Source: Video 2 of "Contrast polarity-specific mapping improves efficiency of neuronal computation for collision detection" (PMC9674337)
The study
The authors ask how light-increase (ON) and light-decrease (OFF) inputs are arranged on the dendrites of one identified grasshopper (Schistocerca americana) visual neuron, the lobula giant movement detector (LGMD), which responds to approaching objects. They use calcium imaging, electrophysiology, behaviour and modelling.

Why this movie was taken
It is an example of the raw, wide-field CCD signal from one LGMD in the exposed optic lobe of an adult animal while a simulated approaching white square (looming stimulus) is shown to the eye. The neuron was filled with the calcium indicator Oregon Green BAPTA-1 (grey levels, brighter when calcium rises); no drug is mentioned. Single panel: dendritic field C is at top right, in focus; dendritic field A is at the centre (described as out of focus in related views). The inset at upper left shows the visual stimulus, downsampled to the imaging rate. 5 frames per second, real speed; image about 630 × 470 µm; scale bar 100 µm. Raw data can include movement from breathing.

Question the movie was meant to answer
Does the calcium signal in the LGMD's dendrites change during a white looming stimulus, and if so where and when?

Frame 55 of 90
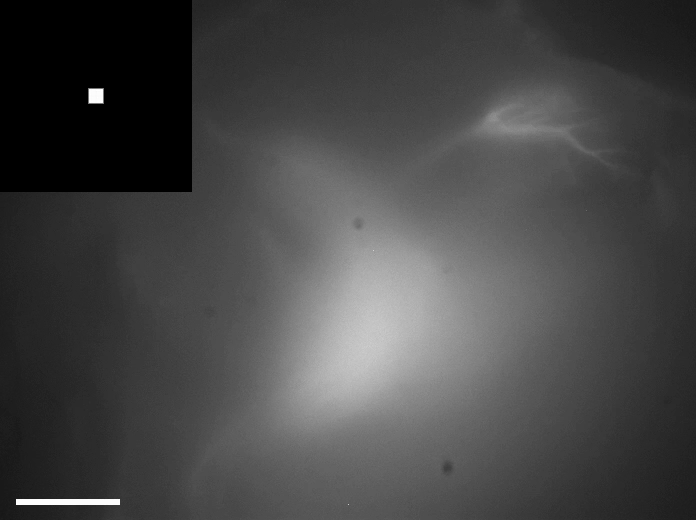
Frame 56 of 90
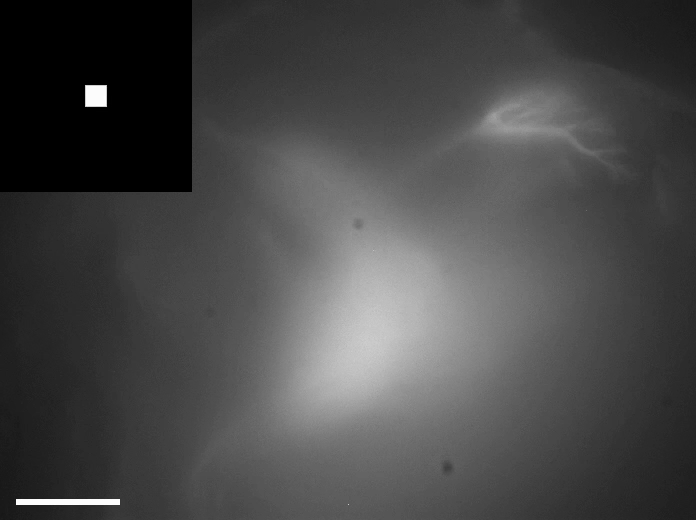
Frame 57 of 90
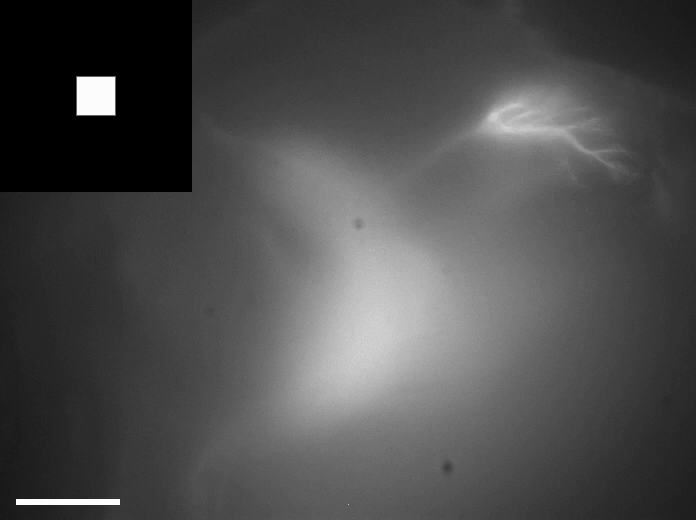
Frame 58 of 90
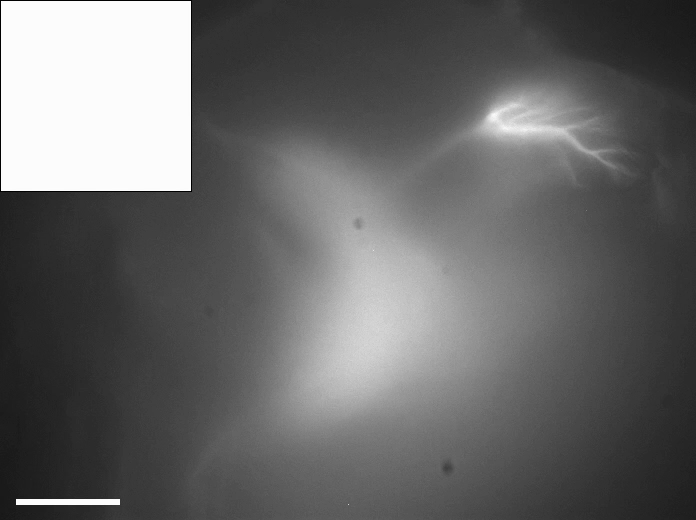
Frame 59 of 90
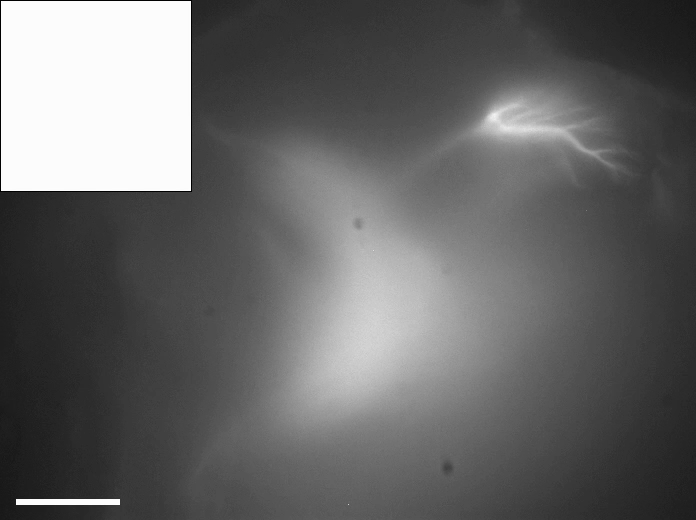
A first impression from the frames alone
A field linked mainly to inhibition shows a large calcium rise to a brightening loom, and falls as soon as expansion ends. Seen: field C is flat through the dark period and slow early growth, starts rising around frames 52-54, brightens along the whole in-focus arbor by frame 57, peaks at frame 58 (main branch about 90% above rest) and falls from frame 59 although the bright square stays. Known: fields B and C were mainly associated with feedforward inhibition, and OFF excitation was mapped to field A. Inference: ON excitation reaches field C and follows light increments, not steady brightness. One neuron may therefore keep ON and OFF excitation on separate dendrites. The calcium could enter through receptors, voltage-gated channels or both.

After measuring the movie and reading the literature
Separate dendrite branch responds to brightening, as authors reported
A grasshopper looming-detector neuron shows a large, brief calcium rise in one small dendritic branch system when a bright object approaches; this is real, but it is the main result of the paper the movie comes from.

Not tested in these movies: the receptor, membrane voltage, inactivation of field C, or a second white-loom trial. For these I rely on the paper.

The LGMD is a single grasshopper neuron that detects approaching objects. Its large dendritic field A receives a map of light-decrease (OFF) excitation; the smaller fields B and C were thought to receive mainly inhibition. The first reader noticed that field C lights up as a white square approaches and fades when the approach ends.

The pixels confirm this for one trial in one neuron. All 40 field C tiles rise, peak at frame 58 and are lower at 59, while the screen stays white to frame 71. The main branch peaks 90% above rest; field A changes by 8-13%, perhaps partly scattered light. Field A and the spike zone also peak at 58. Movement, saturation and stray light do not explain the rise. Stimulus timing is known only to about 0.2 s.

Polarity bias appears in 3 of 4 other stimulus movies. In the same neuron a black loom raises field A about seven frames before field C. A step to white raises 39 of 40 field C tiles and 10 of 60 field A tiles; a step to dark raises 60 of 60 field A tiles and 2 of 40 field C tiles. Three measurements go the other way. A black dot drives field C too, and field C reaches half-rise before field A. Field C's decay shows a small excess at the dark step against a fitted exponential. With background subtracted, 41 of 60 field A tiles rise slightly at light-on. The fields are biased, not exclusive.

The best explanation is ON excitation of field C through calcium-permeable nicotinic receptors. The movies show place, polarity and timing. The paper adds that acetylcholine causes calcium entry only in exposed field C branches, and that mecamylamine removes 80% of the ON response there. The drug also reached part of field A, and the authors do not know whether field C is passive, so some voltage-gated entry remains possible.

None of this is new. Fig 2 plots this trial and 17 animals, and the Video 2 legend points to the field C rise. The earlier papers I opened treat field C as a target of inhibition or as having less sag, in the passages read.

One undiscussed detail, calcium lasting longer at the base (1.8 s against 0.7 s), is already plotted in Fig 4B and has simple explanations. The observation is sound, the inference largely right, and both belong to the source paper.

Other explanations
1. Voltage-gated calcium entry driven by whole-cell depolarisation (sole cause about 5%; some contribution perhaps 20%). For: all fields peak at the same frame, the SIZ follows within 1-2 frames, field C passivity is untested. Against: light-on and light-off steps dissociate field C from field A; ACh entry is local.
2. Inhibition causing the rise (about 1%). For: field C was known for inhibition, which could raise calcium driving force, as Zhu 2018 suggests for field A. Against: the nicotinic blocker removes most of the signal and field C inhibition is OFF-driven.
3. Motion, focus or stray light (about 1%). Against: checks.
4. Scatter from elsewhere in the cell (about 1% for field C). Against: the largest change is in sharp in-focus field C branches. The 5-13% rises in field A and background may well be scatter.
5. Response to steady brightness (about 1%). Against: 40 of 40 tiles fall while the screen stays white for 13 more frames. Indicator decay and 5 Hz sampling hide the input's own time course.
6. Field C carries both polarities nearly equally (about 1% for this neuron). For: black loom and black dot responses. Against: field C peak about 45% for ON and 6% for OFF in Fig 2D-E.

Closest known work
Nearest: PMC9674337 (opened), the source paper: same neuron, same trial, same claim. Nothing in the main finding is left as new.
PMC5997271, Zhu 2018 (opened, passages): calcium imaging of the LGMD's retinotopic excitatory field, with calcium said to enter exclusively through nicotinic receptors; field C appears as a target of feedforward inhibition. No field C ON response in the passages read.
PMC5947989, Dewell 2018 (opened, passages): smaller rectifying sag in field C than field A; no ON excitation in the passages read.
PMC11592146, 2024 model (opened, passages): restates OFF inhibition plus ON excitation in field C.
PMC5075876, Rind 2016 (opened, passages): EM of afferents onto the main field; nothing on field C found.
Wang 2018 and Peron 2009 were seen only as cited; searches did not return them.

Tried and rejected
Stray stimulus light, movement and saturation: rejected (a check failed on a software argument). A tip-to-base wave: not claimed, onsets differ by one or two frames at 5 Hz and depend on signal size. Exclusive ON and OFF fields: rejected. My earlier count of 4 of 4 supporting movies: withdrawn; Video 5 is mixed. Comparing Videos 3 and 4 in grey levels: rejected, their scaling differs (field C about 45% against 6% in Fig 2, a check, but 129 against 89 grey). Video 4's late levels drift upward in the background, so only the light-on step was used. Video 7 independence from Videos 5 and 6: not settled; I compared masks of 5 and 6 only (overlap 0.80).

